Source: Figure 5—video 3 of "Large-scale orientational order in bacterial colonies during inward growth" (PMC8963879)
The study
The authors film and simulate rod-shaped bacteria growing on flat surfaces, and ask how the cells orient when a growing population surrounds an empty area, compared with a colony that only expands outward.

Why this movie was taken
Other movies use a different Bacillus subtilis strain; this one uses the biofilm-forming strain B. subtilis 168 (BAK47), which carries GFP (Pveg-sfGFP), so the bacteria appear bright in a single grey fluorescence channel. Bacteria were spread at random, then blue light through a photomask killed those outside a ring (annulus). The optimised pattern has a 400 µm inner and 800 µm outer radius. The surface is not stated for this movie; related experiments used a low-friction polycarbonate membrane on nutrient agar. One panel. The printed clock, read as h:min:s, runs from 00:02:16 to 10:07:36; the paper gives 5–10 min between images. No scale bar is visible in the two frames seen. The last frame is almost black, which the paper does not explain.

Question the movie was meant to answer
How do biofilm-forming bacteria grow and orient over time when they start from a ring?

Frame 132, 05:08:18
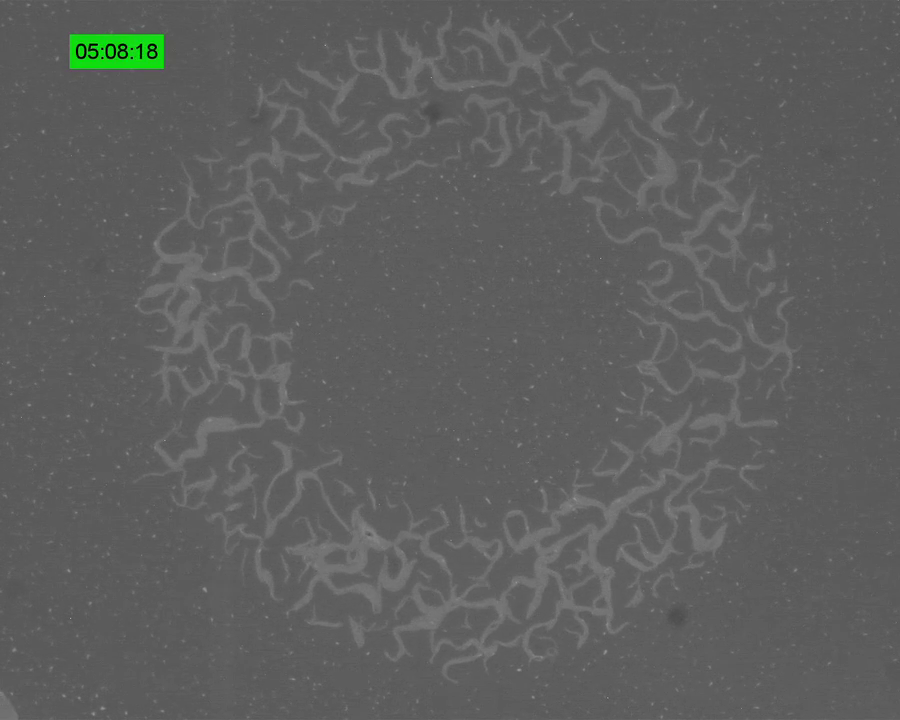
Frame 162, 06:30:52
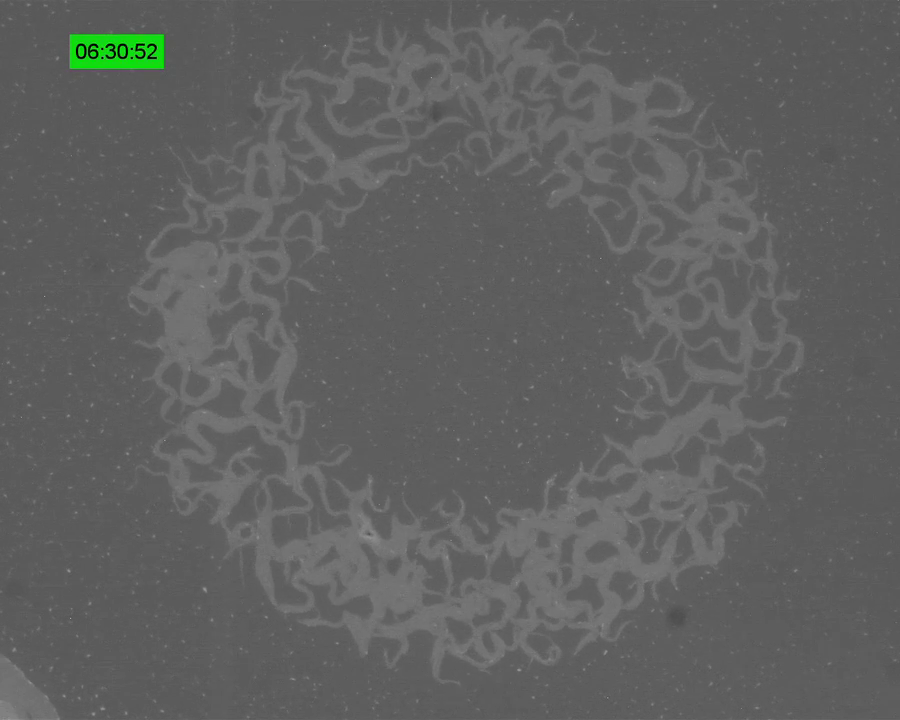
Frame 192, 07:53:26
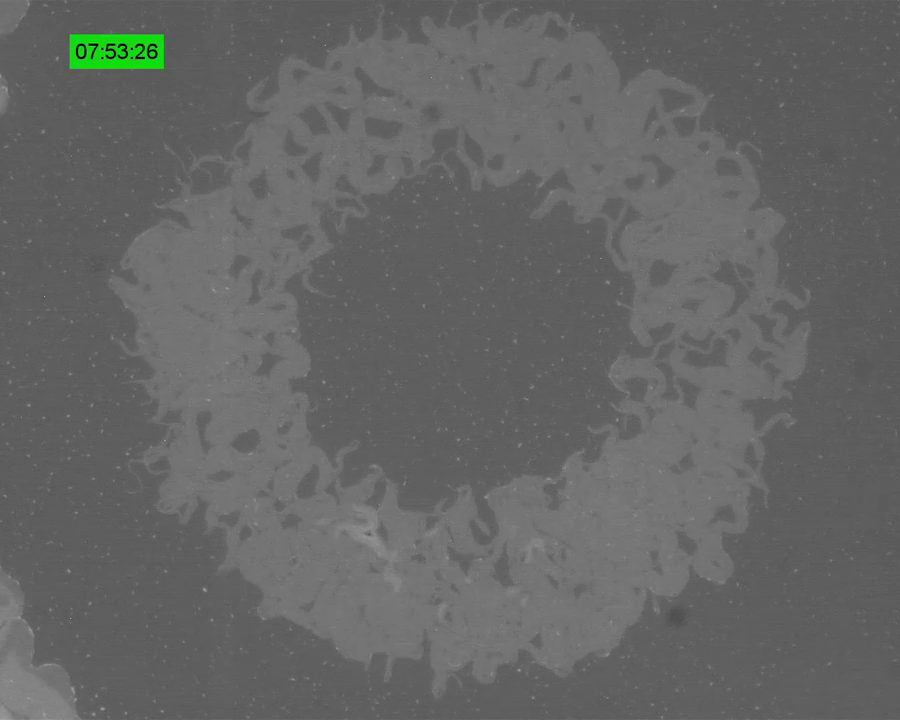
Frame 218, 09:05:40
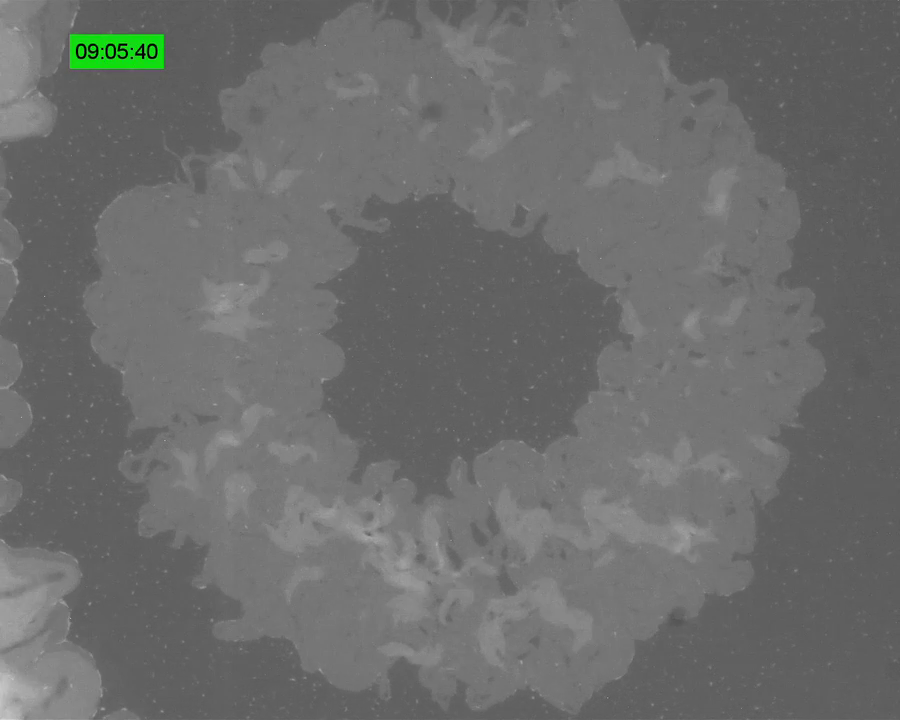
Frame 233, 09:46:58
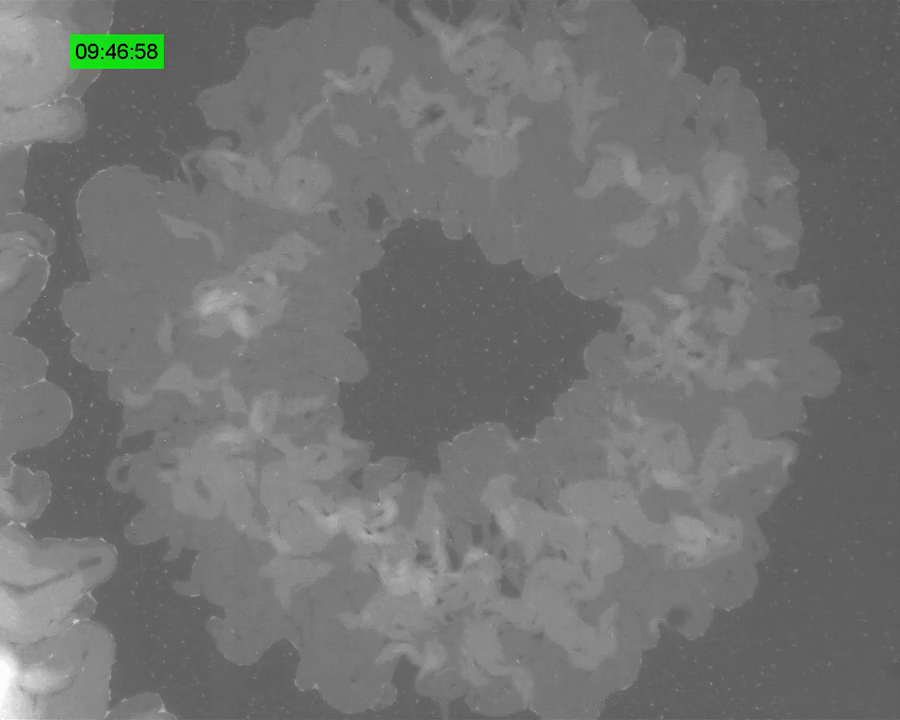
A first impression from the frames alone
The first region to become solid stays one layer for over two hours, then stacks when the rest of the ring does. Seen: the upper left flank is largely continuous by about 06:00, yet keeps an even, single-layer GFP level until small bright spots appear there around 08:14 and a clear patch by 08:45. Other regions start patches in a similar window although they closed much later, while the lower knot brightens from about 05:40 among open pockets. Inference: local closure is not enough for stacking. While neighbouring pockets and the flank's free outer edge can still absorb growth, pressure may stay below threshold, and it may rise only when the ring as a whole loses slack. That would make stacking a property of the connected sheet, with a few local exceptions. Alternatives are a patch-size threshold or a matrix- or age-dependent change that occurs everywhere at once.

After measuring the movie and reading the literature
Bacterial ring stacks region by region, not together
In one ring of bacteria a solid clump on the left stayed one cell layer for over two hours; second layers then appeared roughly in the order in which parts of the ring had filled in, with 7 of 12 parts starting before the last part had filled.

Cause was not tested here: there are no force data, confocal stacks or partial-arc experiments, and only one ring per strain.

The first reader saw the upper-left flank go solid early, remain one layer for over two hours, then stack with the rest, and proposed that stacking waits until the whole ring loses slack. The flat interval is real: fluorescence stays at about 19-21 units from 6.0 to 8.1 h, and material at about twice that level appears from 8.23 h.

The flank itself was not closed at 6 h. A single solid patch sat among open pockets. The surrounding sectors reached 95% coverage only at 7.9-8.2 h, and 5% of their area was bright 0.7-0.9 h later, against a ring mean of 0.59 h. That is well short of two hours, but the flank is consistently slower than average, which favours part of the reader's idea: local solidity is not sufficient. Most of the original patch was still flat at 9.1 h; brighter material began at its inner margin and further inboard. Why the patch stayed flat is unknown, since it lay as far from large open spaces as typical stacking sites.

Stacking was not simultaneous. Over 12 sectors it followed closure (rho 0.88, slope 1.08), and none of 11 rotations did as well. Seven of 12 sectors began before the slowest had closed. The relation stayed positive in all 36 settings, and without the knot the delay was tighter than onset in 32 of 36. At single points, however, the delay is broad (SD 0.74 h, 79 seeds).

The non-chaining strain gives partial support. Ten of 12 sectors, or nine without a probable debris hit, began before the slowest closed, and open network is visible beside stacked regions. Yet delay was tighter than onset in only one of four tests, and its 21 seeds showed no significant central preference.

Regional pressure is the simplest account. Seeds here favour mid-band and high modelled pressure, but no threshold fits, and with small pockets as outlets the model puts highest pressure in the flat flank until 7.4 h. Strict whole-ring closure is contradicted; a partial-coverage trigger is not.

The paper already reports stress-driven second layers at mid-annulus and shows frames of this movie. E. coli work found layers starting at colony contacts rather than older centres. Only the sector timing is left as new.

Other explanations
1. Ring-wide loss of slack (first reader), about 20%. For: outside the knot, first patches appear at roughly 80-90% band coverage in both movies; the flank waits longer than average; local timing is weak in video 1. Against: strict whole-ring closure is contradicted by 7 of 12 sectors here and 9-10 of 12 in video 1 starting before the slowest closes. A partial-coverage trigger followed by local spread is not excluded.
2. Patch-size threshold alone, about 10%. For: seeds lie slightly deeper than chance (mean percentile 0.59). Against: the flank's first patch was 65 px from a void, but many elsewhere began at 9-37 px.
3. Matrix or age change everywhere at once, about 5%. Against: ordered onset over 1.2 h, old patch mostly flat. Local age cannot be separated from local closure.
4. Local defects: knot, debris, trapped pockets, chain crossings; likely contributor. For: early knot, debris in a flank stack, first video 1 patch by the lower cleft. Not tested statistically.
5. Focus, display or bleaching artefact, under 3%. Patches persist, grow and have edges after normalising.

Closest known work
Nearest opened: PMC8963879 (source): same stress-driven, mid-annulus second layer; does not give timing by sector.
PMC4208374 (E. coli, passages opened): second layers often start where colonies collide rather than at their older centres. Same logic as stacking beside, not in, the old patch; differs in species, agarose cover and scale.
PMC6533293 (same strain BAK47, passages opened): local buckling gives early multilayers, like the knot; no ring.
PMC11754464 (Myxococcus, passages opened): stochastic layer nucleation near defects in motile cells.
PMC12106844: search result only, not opened.
Left as new: only the sector-by-sector timing against closure, in one chaining ring, with partial support in a second strain.

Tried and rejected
First-patch timing without time floors was dominated by the knot and, in video 1, by false positives from an unstable single-layer level; redone with floors. The earlier idea that the old patch stays flat because it lies near the free edge is withdrawn: its distance to open space matches that of seeds. A radial position of 0.08 for the patch at 6 h is invalid, because open pockets connect to the central hole. Trackers differ (bright fraction 0.03 or 0.15 at 9.09 h), and template points scatter by 20-24 px late. No constant pressure threshold found. One script failed. Searches at checks were mostly unrelated.

